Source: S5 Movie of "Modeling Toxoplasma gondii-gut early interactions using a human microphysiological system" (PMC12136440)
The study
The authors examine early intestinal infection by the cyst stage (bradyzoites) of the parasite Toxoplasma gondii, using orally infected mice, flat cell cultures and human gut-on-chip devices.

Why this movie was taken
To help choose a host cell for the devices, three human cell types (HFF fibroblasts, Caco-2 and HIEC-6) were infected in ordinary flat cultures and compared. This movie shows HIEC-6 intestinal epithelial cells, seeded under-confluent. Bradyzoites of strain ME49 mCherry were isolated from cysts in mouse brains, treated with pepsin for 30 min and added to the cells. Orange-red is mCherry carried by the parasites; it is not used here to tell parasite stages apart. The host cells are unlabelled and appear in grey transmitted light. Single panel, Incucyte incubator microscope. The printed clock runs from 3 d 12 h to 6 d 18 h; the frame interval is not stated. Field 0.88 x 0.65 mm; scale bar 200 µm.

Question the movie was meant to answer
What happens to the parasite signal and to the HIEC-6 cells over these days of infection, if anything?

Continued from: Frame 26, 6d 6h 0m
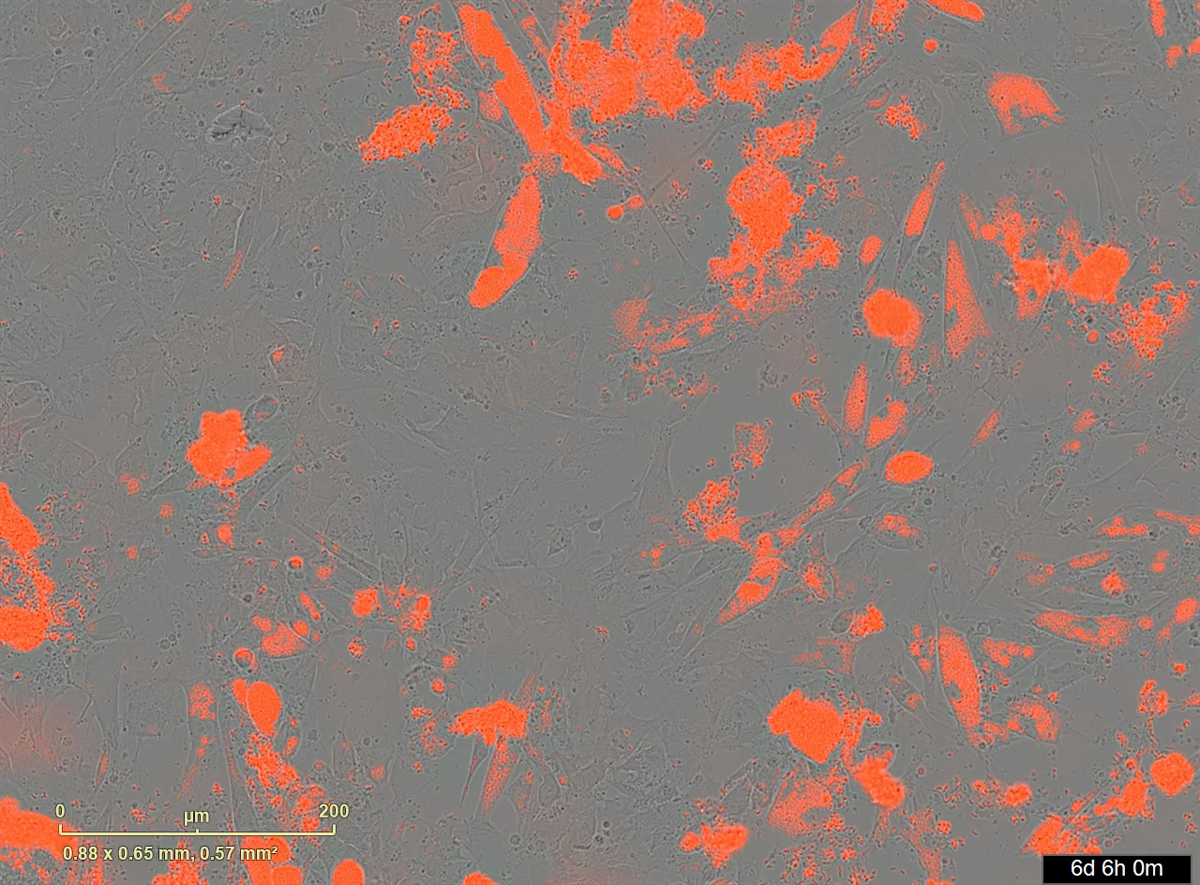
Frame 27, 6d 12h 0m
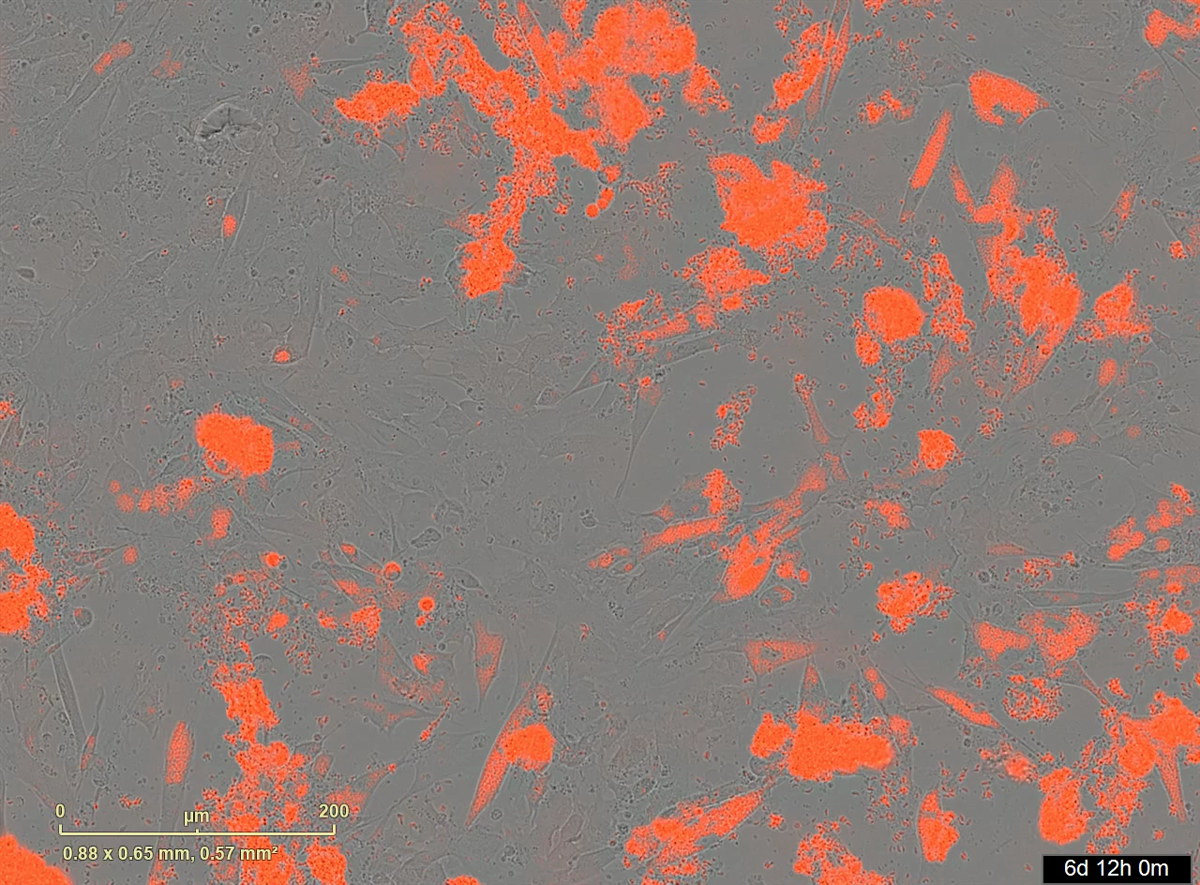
Several hosts loaded together now reach the end of the cycle within one six-hour window, and lysis seems to be catching up with refilling in the most heavily infected areas. Parasite-covered area still rises, but by about 15%, after gains above 30% in each of the two previous intervals. In the original group, the long, smooth packed hosts have become grainy, branching masses, and the elongated host just below is now a trail of grains ending in a clump, so their membranes have probably failed. At right, the speckled wedge-shaped host is now a loose column of grains. The smooth oval there has contracted into a lumpy body about 33 µm across, which could be rounding as much as rupture. The notched wedge toward the lower right is no longer recognisable; loose clouds nearby may be its remains, though it could also have contracted or moved.

Many single grains lie on smooth, cell-free patches there, probably released parasites with fewer hosts left to enter. Growth continues where hosts survive: spindle and wedge-shaped cells hold dense loads, including newly evident ones at lower left. The host that was the larger sphere remains a compact, packed body among them. Toward the upper left and centre, many hosts still show no parasites.

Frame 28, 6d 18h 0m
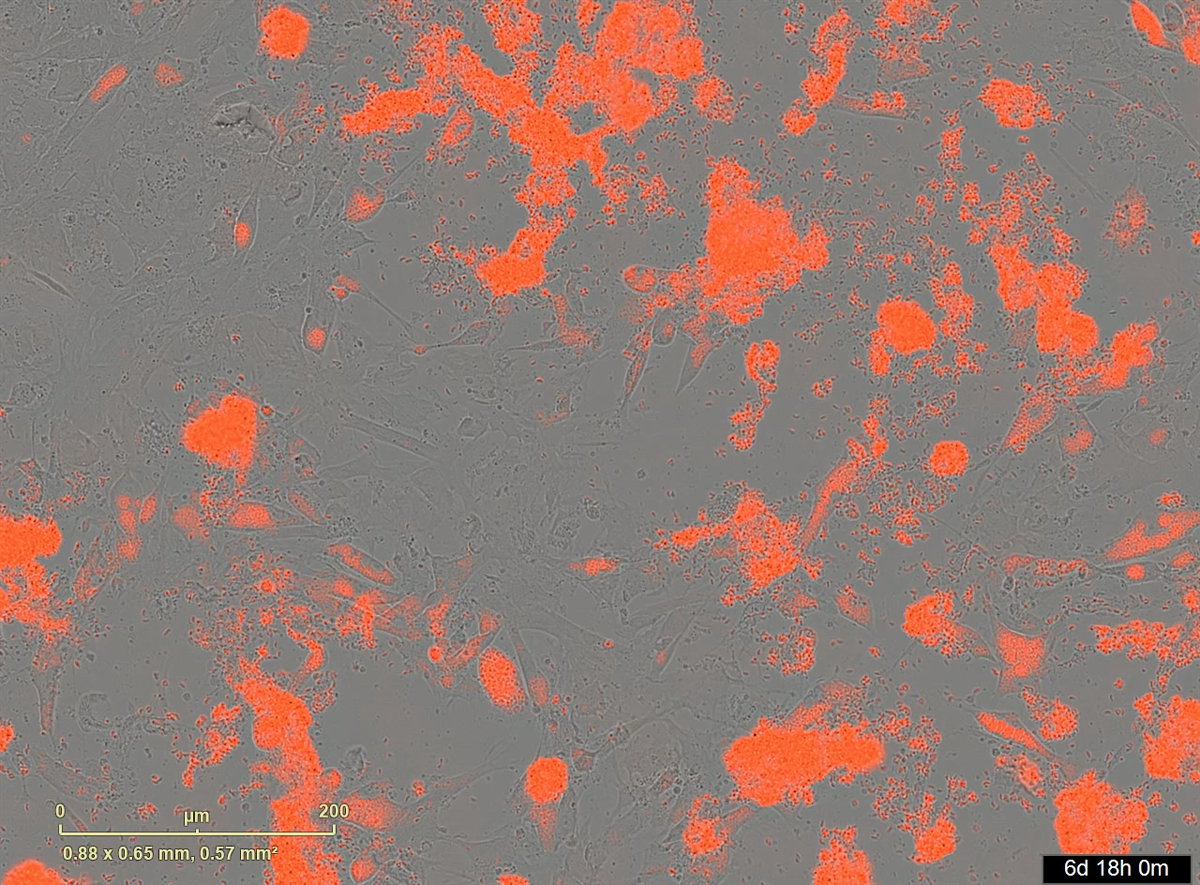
Hosts are being used up in the heavily infected right half, where released parasites appear to accumulate faster than surviving hosts can take them in; parasite-covered area grows only about 9% in this interval. A spread host with a dark, probably nuclear notch, beside the large mass at lower right, is replaced by a ring of loose grains, so it probably lysed. The packed host near the upper right turns ragged, and a trail of grains lies about where a slender spindle-shaped host had been. Single grains litter cell-free ground.

Surviving hosts still support growth: one wedge-shaped cell becomes denser, while its loaded neighbour is no longer recognisable. A lumpy infected host nearby is now a sphere about 29 µm wide, probably losing adhesion before rupture. The host that was the larger sphere is still compact, though grains surround it.

Toward the upper left, a packed mass about 40 µm across sits where no infected cell was visible six hours earlier. Division cannot build that load so fast, so an infected host has probably moved in, from beyond the edge or above the layer. Small clusters nearby suggest infection is also entering the spared area, though many hosts there and in the centre still show no parasites. After more than three days of filming, HIEC-6 thus appear to sustain repeated parasite cycles, at the cost of progressive host loss.

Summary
*Toxoplasma* multiplies inside HIEC-6 cells, escapes and infects more hosts. At 3d 12h, parasites occupied a few compact foci among mostly spread, attached cells. By 4d 6h some hosts carried larger loads and small clusters had appeared in separate cells, fitting division plus reinvasion. By 5d 0h infection was in several parts of the field, and some packed hosts had rounded up. From 5d 12h, smooth loaded hosts turned into ragged clouds, probably through lysis. By 5d 18h fine grains fanned through neighbouring spindle-shaped cells, probably the next round of invasion. These unsynchronised cycles overlapped through 6d 6h. From 6d 12h many loaded hosts broke down together, growth of the parasite-covered area slowed, and by 6d 18h single parasites littered cell-free ground. Many hosts toward the upper left and centre still lacked visible parasites. Rupture and entry were never caught directly, and mCherry does not show parasite stage.

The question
The parasite signal rises greatly and spreads from a few foci to much of the field, while HIEC-6 cells fill, round up and are progressively lost. Signal covers about 0.4% of the field at 3d 12h, 3% at 5d 0h, 12% at 6d 0h and 19% at 6d 18h; it doubles roughly every 13 h until 6d 0h, then slows. Earlier frames in the file hold only scattered spots, under 0.02% through 2d 6h, so the foci are mostly growth, not inoculum. The movie answers this clearly for the overall trend. It answers only partly for mechanism: six-hour gaps, field shifts and unlabelled hosts prevent firm tracing of division, exit and entry, and covered area is not a parasite count. With no uninfected control, blaming infection for host loss is an inference, supported by its concentration in loaded areas. In the companion movies, one field each, signal reaches about 26% in HFF and under 1% in Caco-2, so HIEC-6 resembles the permissive fibroblasts.

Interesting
1. A packed host can stay compact while others disintegrate within six hours. The larger sphere is smooth or lumpy from 5d 0h to 5d 18h, turns angular at 6d 0h, and a compact body persists there to 6d 18h. Exit may be delayed in rounded hosts. Confidence: moderate, because identity across frames is inferred from position. Test: minute-scale imaging with a membrane-integrity dye, then calcium ionophore; in other work ionophore makes tachyzoites exit rapidly but not bradyzoites (PMC11934331), so a stage marker is needed too.

2. Loaded hosts may drift and seed distant sites. The second sphere moves about 55 µm by 6d 0h and is gone at 6d 6h without a grain cloud, a large mass appears at left by 6d 6h, and a packed mass about 40 µm wide appears at upper left at 6d 18h. A diffuse mCherry patch at lower left, perhaps a floating host out of focus, is seen only around 6d 6h and is gone by 6d 12h. Confidence: moderate for movement, low for seeding new infection. Test: label host nuclei, track them, and wash or gel-overlay the culture.

3. Several spread hosts contain evenly scattered grains rather than one compact mass (wedge-shaped cell, 6d 6h), suggesting several separate invasions. Confidence: low; some grains may lie on the surface. Test: inside/outside SAG1 staining with GRA7 to count vacuoles, and mixed two-colour parasites.

